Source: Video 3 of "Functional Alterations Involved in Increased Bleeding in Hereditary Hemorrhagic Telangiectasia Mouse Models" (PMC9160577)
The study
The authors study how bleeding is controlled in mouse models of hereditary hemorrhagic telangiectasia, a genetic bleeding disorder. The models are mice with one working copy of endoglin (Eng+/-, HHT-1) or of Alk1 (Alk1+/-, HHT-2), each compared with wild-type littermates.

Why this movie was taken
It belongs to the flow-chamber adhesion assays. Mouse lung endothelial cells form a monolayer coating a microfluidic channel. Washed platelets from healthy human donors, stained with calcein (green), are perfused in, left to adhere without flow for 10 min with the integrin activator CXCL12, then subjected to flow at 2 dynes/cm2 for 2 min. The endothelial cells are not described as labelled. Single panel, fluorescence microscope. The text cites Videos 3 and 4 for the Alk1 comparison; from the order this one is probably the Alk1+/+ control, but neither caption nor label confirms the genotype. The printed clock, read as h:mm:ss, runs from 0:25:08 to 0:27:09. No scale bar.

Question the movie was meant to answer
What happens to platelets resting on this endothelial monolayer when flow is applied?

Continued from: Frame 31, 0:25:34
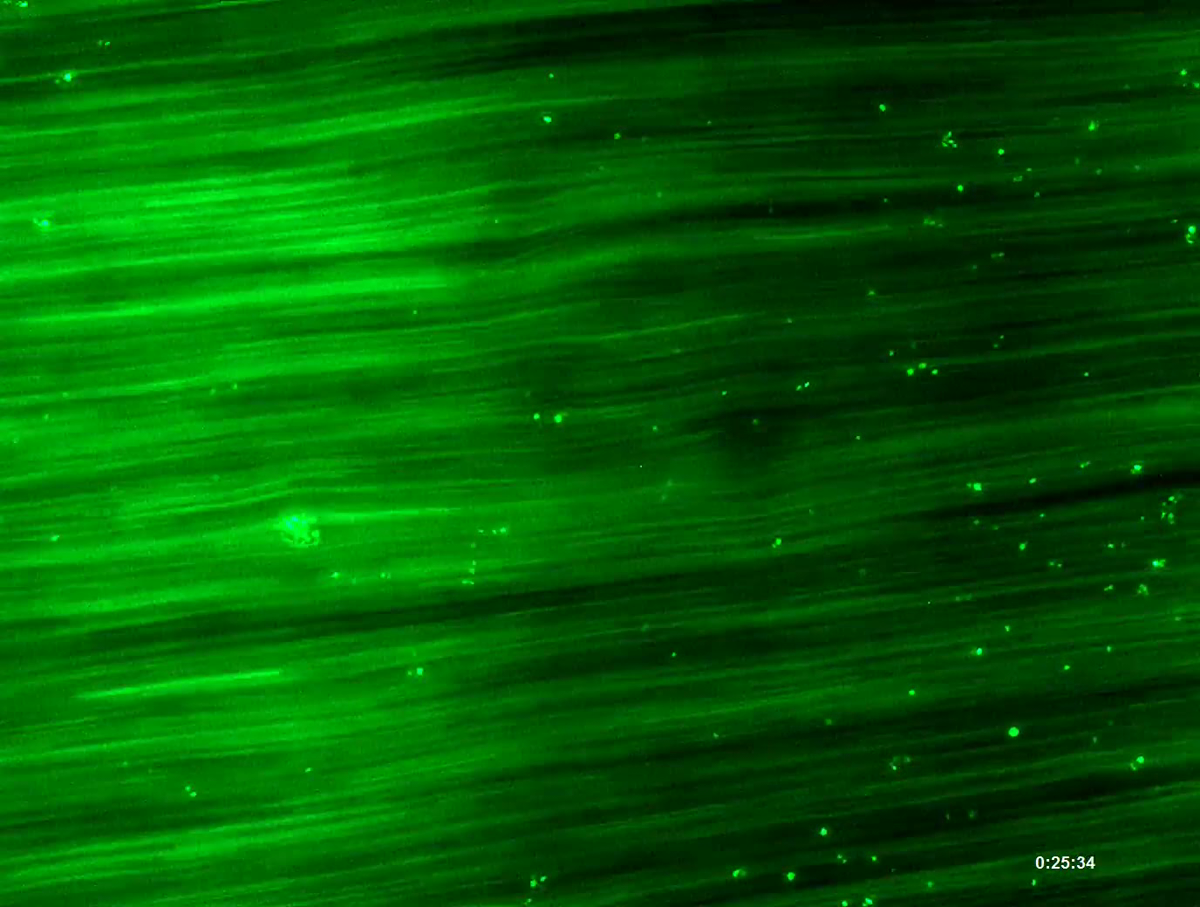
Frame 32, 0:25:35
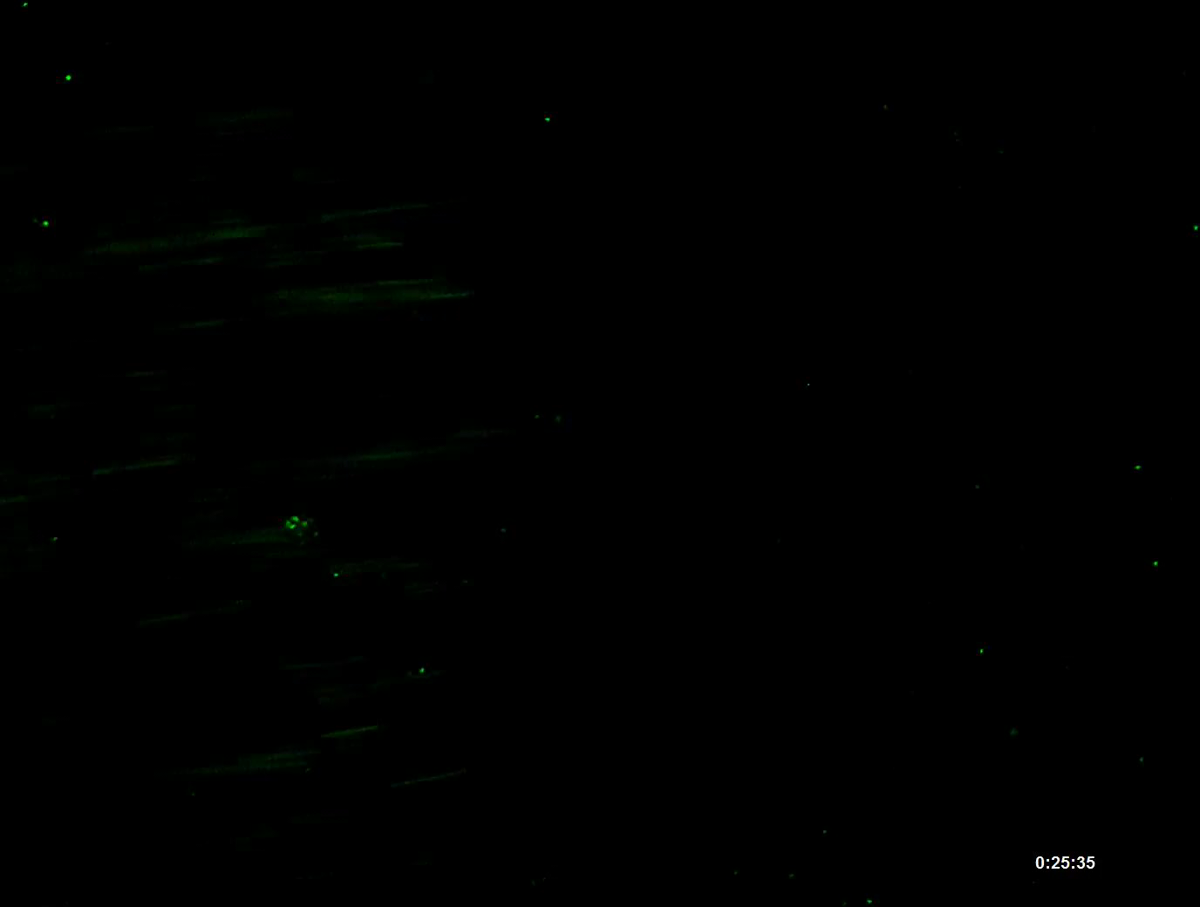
The bound platelets still hold, and nothing here shows that the stream has cleared. The whole field drops to a small fraction of its brightness within about a second, fixed platelets included, so a shorter exposure or weaker excitation is far likelier than washout or calcein leaking from every cell at once.

Through the dimming, most of the brighter platelets keep their places, including the pair near the middle, several spots far downstream and the dozen-platelet patch. Fainter ones have dropped below detection, so their absence is not detachment.

Suspended platelets still pass on the upstream side as separate, shorter streaks, all in the same direction as before. A shorter exposure would shorten streaks by itself, so I can't say that flow slowed. With less glare, the patch resolves into distinct bodies packed in a rounded group, consistent with platelets studding a raised object, probably each attached separately rather than fused into one aggregate.

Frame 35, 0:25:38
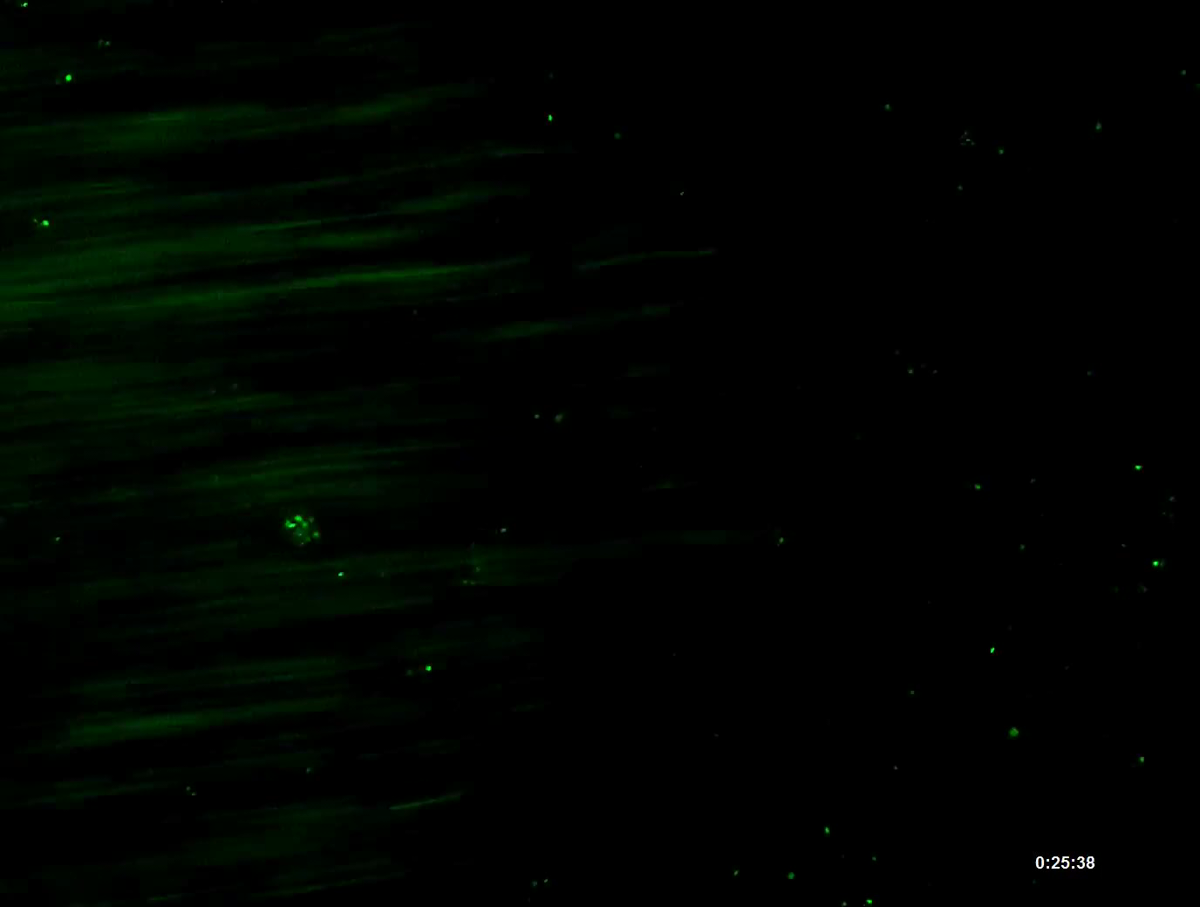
The bound platelets are still under continuous flow, and some grips are giving way, letting cells slip or leave while most hold. The signal dims further, then partly recovers, and many faint spots return where they stood before. This confirms that the earlier loss was an imaging change, not detachment or calcein leakage. The platelet-studded patch holds, as do several bright platelets at both ends of the field.

Against those fixed neighbours, one downstream platelet slides about two of its own widths further along the flow and two near the patch creep less than that, plausibly as bonds at the rear fail and new ones form ahead. At least one spot visible in the dim field is missing from the brighter one, so it has probably detached.

Suspended platelets still pour in. Their longer, merged streaks may reflect longer exposure, so they give no clean measure of speed. Cells moving this fast could not stop at mid-field, so the streak-poor downstream side probably reflects detection, not clearance.

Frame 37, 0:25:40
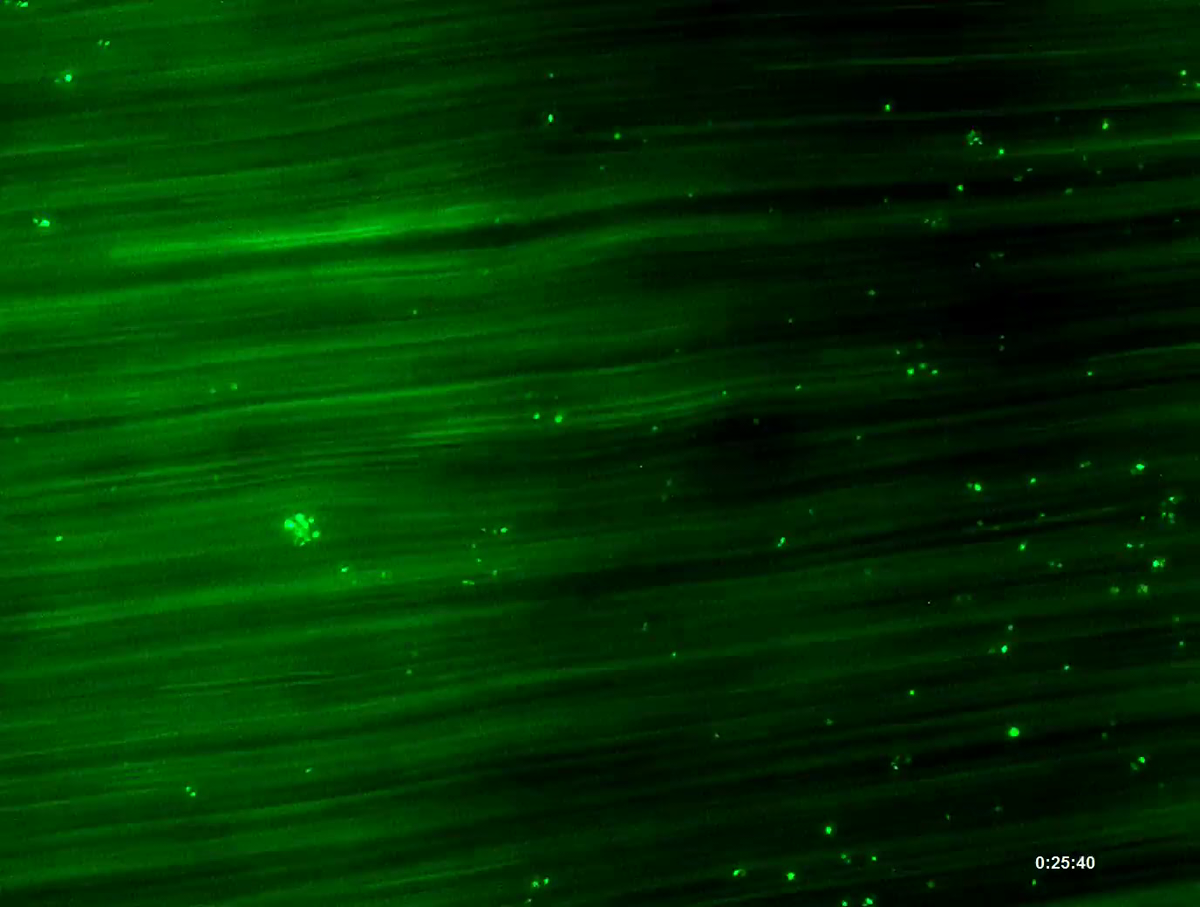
The bound platelets are still being tested under a continuous stream: most grips hold, a few slip and at least one fails completely. Near the platelet-studded patch, a bright platelet vanishes within about a second, while the field is still dim and a faint companion stays put. It has therefore probably detached, showing again that lying side by side is not enough to secure a platelet.

Downstream, one platelet slides one to two of its own widths along the flow. A small cluster creeps about one width while a close neighbour does not move. Because the cluster moves together, its platelets may be joined to each other or carried on a loosely anchored endothelial cell or fragment.

Brightness then jumps back, again an imaging change, and many faint platelets reappear in place rather than being newly captured. Streaks now span the whole field, confirming that the downstream side had not cleared. The suspended cells have not washed out, so the final adherent count must wait.

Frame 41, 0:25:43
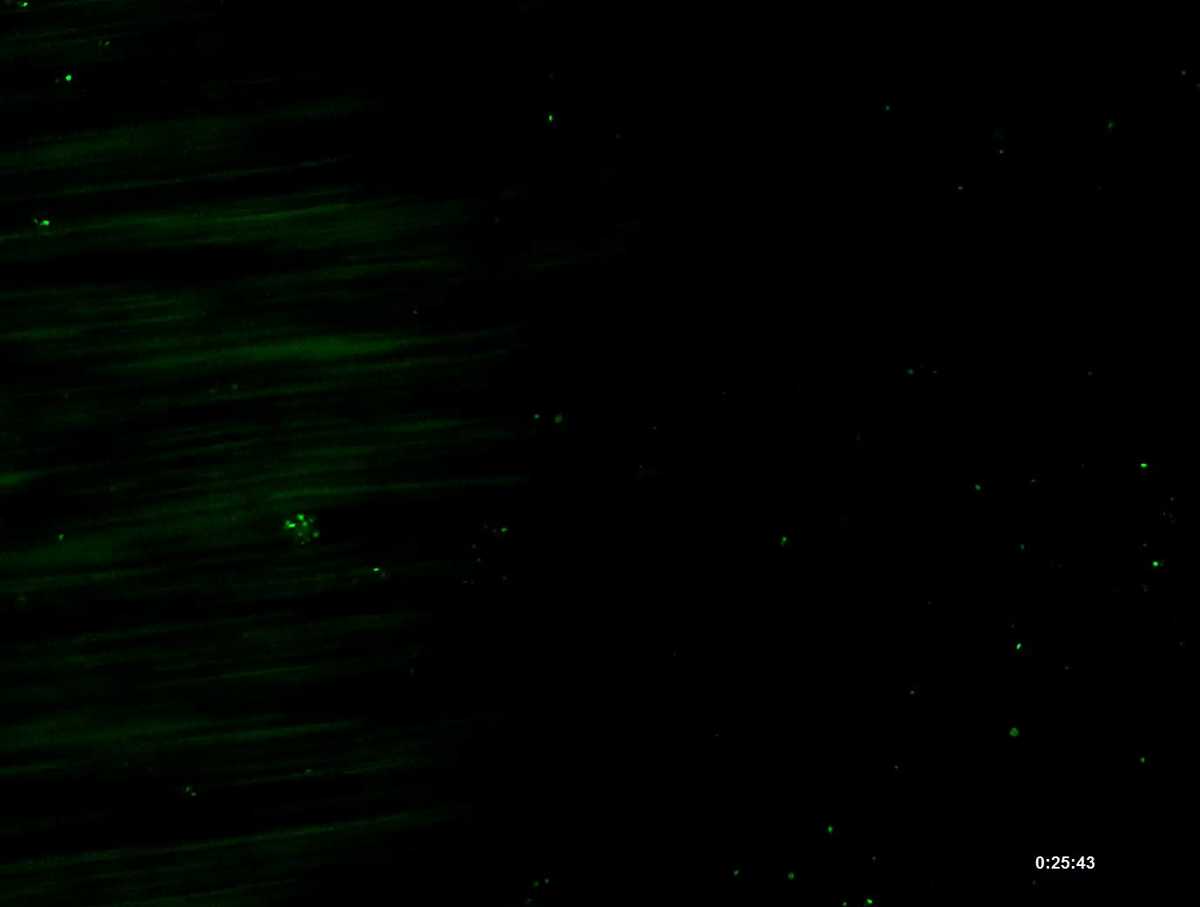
Most bound platelets keep resisting the stream, while a few contacts yield gradually, letting cells travel along the endothelium without being lost. Near the platelet-studded patch, which itself holds, one platelet barely moves at first, then slides faster, covering about three to four of its own widths and ending beside a companion. That is far slower than the suspended cells, so it is probably still tethered or rolling, with rear bonds failing faster than new ones form ahead. Whether the companion will catch it can't yet be told.

Farther downstream, another platelet creeps one to two widths, and the small cluster seen creeping earlier moves on past its fixed neighbour. Its members stay together, so they may be joined or share a mobile support.

Brightness surges, then collapses across fixed and moving cells alike, again an imaging change, so the faint platelets' disappearance is not detachment. Streaks remain upstream, so washout is not complete.

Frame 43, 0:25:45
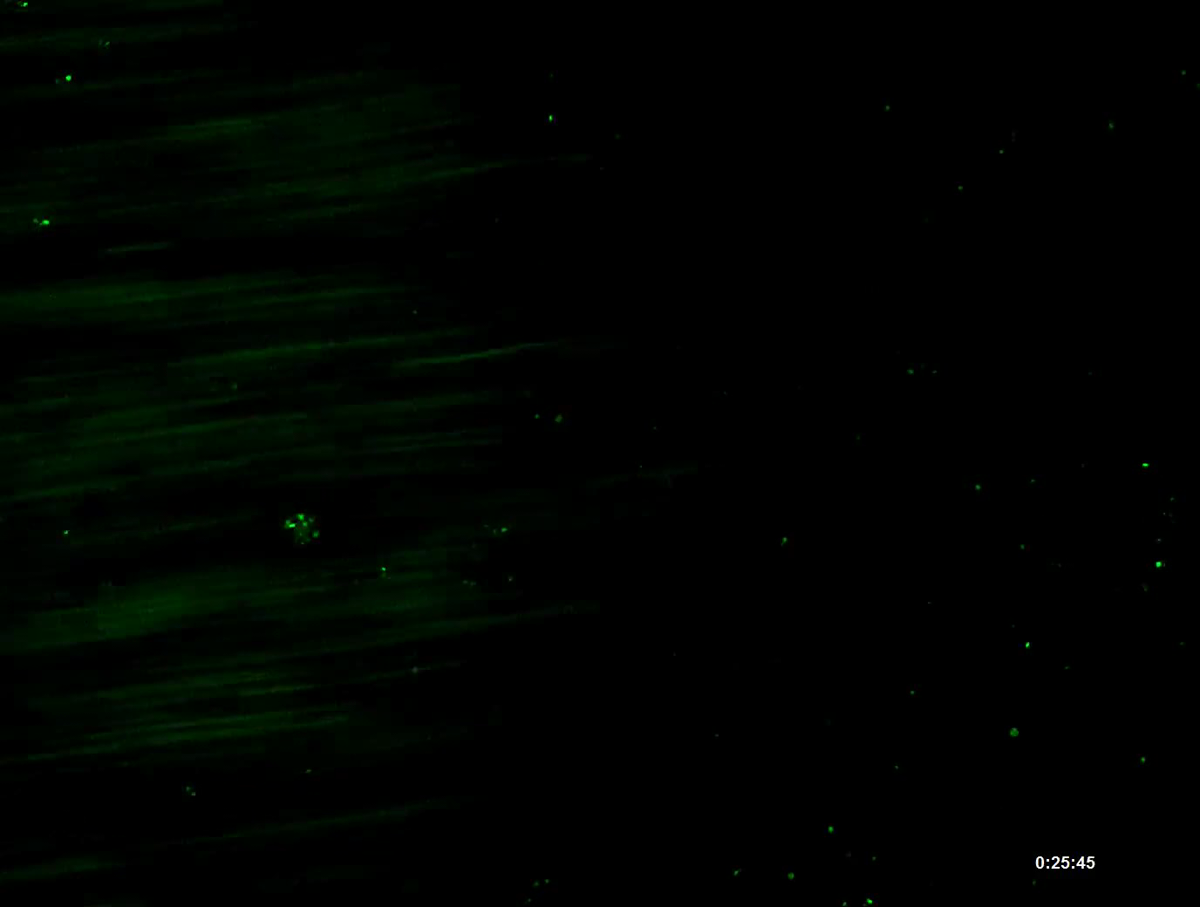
Most bound platelets hold under continuing flow, and one slider appears to have been stopped. The platelet that had been sliding near the studded patch advances about one more width in the first second, meets its companion and then makes no further progress. An arrest exactly there suggests that it is caught by the companion, perhaps through fibrinogen bridging between their αIIbβ3 integrins, or simply lodges against it. A sticky endothelial site under both would look the same, and two seconds can't show that the hold is permanent.

Others are still yielding. The mobile cluster far downstream advances about two platelet widths, leaving its fixed neighbour behind. A single platelet in the same region creeps roughly one width in two even steps, as expected if bonds keep failing and re-forming, and one upstream moves slightly less. The patch and many neighbours stay fixed, and I see no clear loss among the brighter bound cells.

The streaks thin and then fill in while fixed platelets keep similar brightness, so suspended platelets probably arrive unevenly. Washout is still incomplete.

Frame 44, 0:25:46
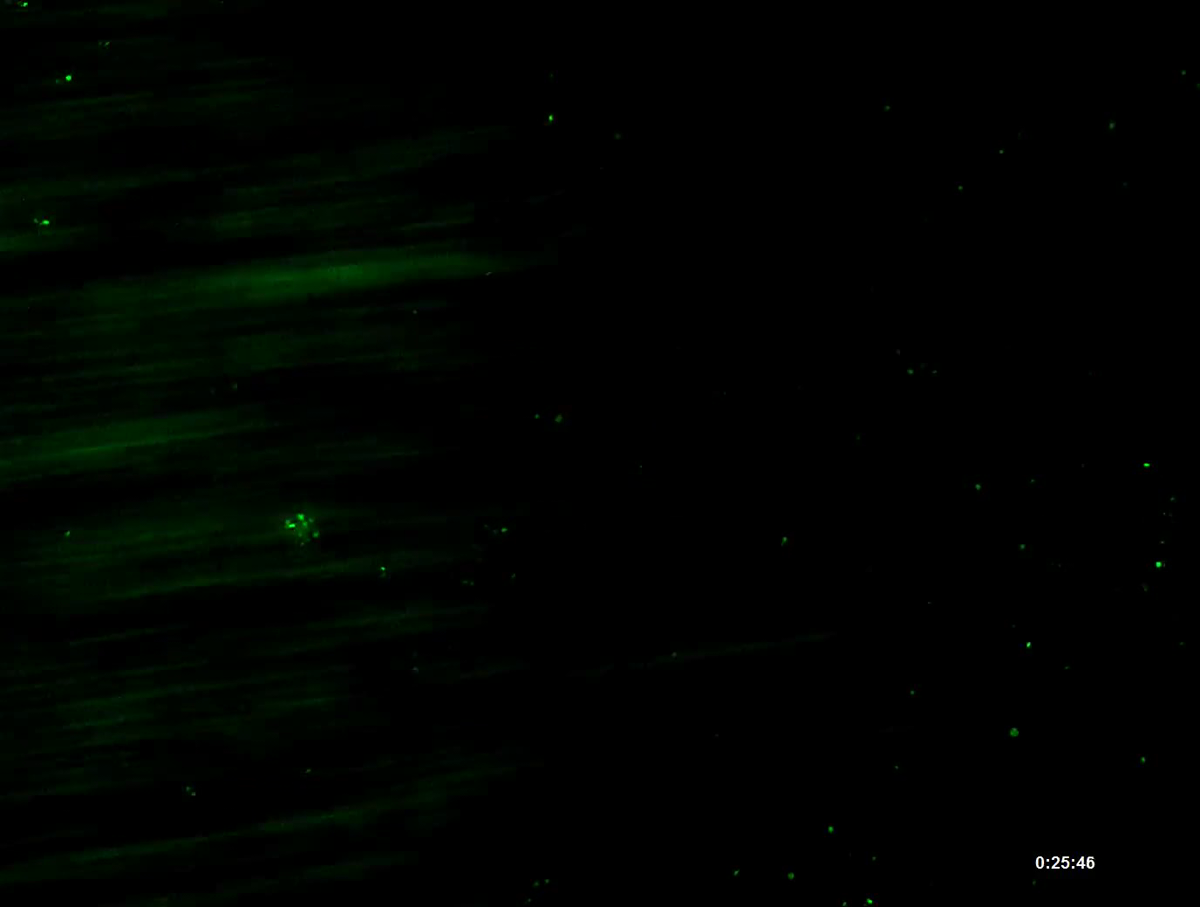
The bound platelets hold their places over this second or so, and their adhesion does not visibly change. The studded patch, the bright platelets around it and those far downstream all keep their positions to within about a width, and I see no clear loss. None of the bright cells near the patch has moved on, which fits the stopped slider still being caught, though so short an interval adds little. Slipping seems to come in episodes at individual contacts, as expected if a few bonds fail by chance while most share the load.

The suspended platelets are still arriving unevenly. The densest stream has moved from below the patch to a lane above it, while fixed neighbours keep similar brightness, so cell supply varies across the channel. Many streaks are broad and diffuse, probably because those cells pass above the focal plane, out of reach of the endothelium. One faint streak runs beyond mid-field, so cells still travel downstream and washout is incomplete.

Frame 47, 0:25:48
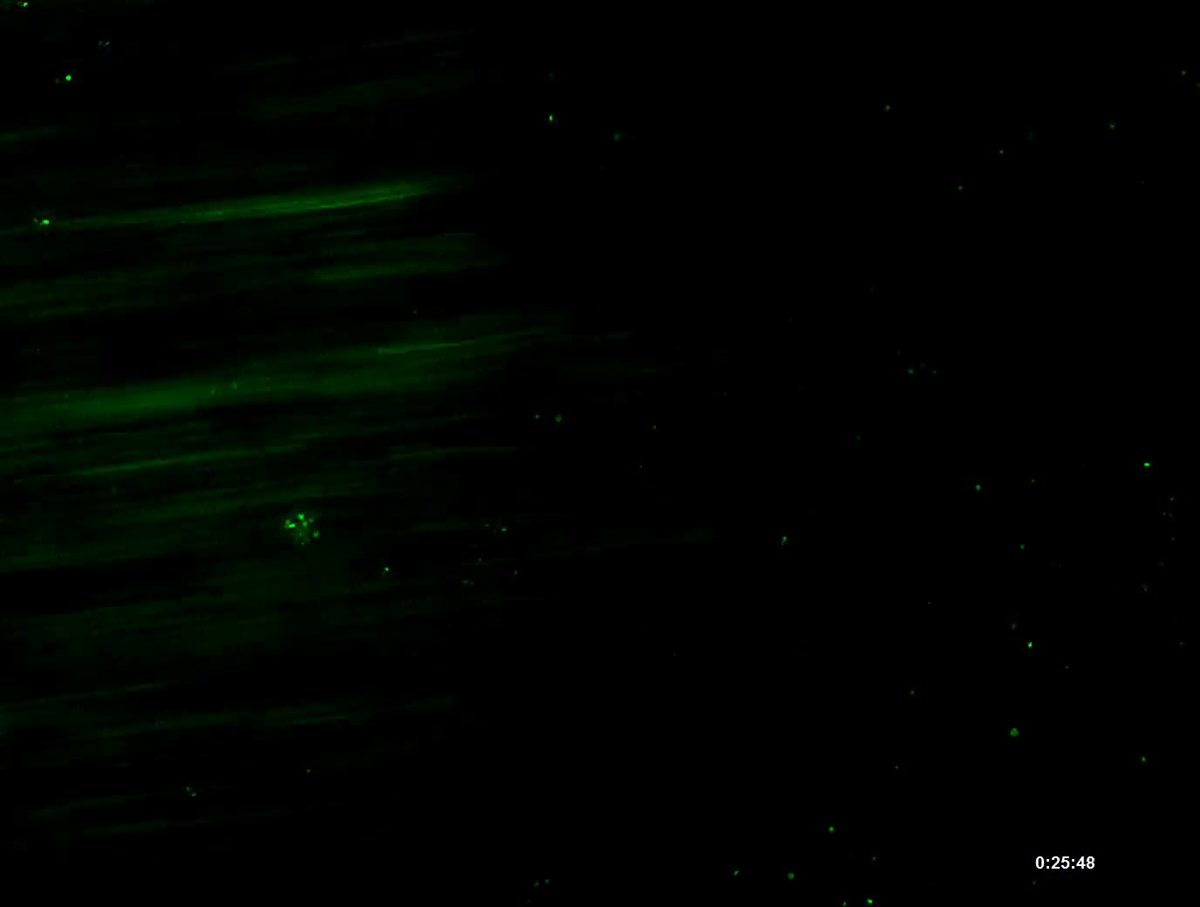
Most bound platelets hold, but at least two give way and one may be caught, so the adherent population is still turning over under flow. Far downstream, one of the brightest spots vanishes within the first second while its neighbours stay at similar brightness, so it has probably detached. It shows no visible creep beforehand, as expected if its last few bonds failed almost together and the stream carried it off.

Upstream of the studded patch, another platelet dims, shifts about one width along the flow and is then gone. Just past the patch, a platelet creeps less than a width without leaving. Similar drag thus produces loss or slipping, depending probably on how many bonds remain and whether new ones form in time.

A faint spot appears downstream of the patch and remains, possibly a newly arrested platelet, though a second is too short to call it firm adhesion. The patch itself is unchanged. Dense lanes of suspended platelets keep shifting across the channel, so washout remains incomplete.

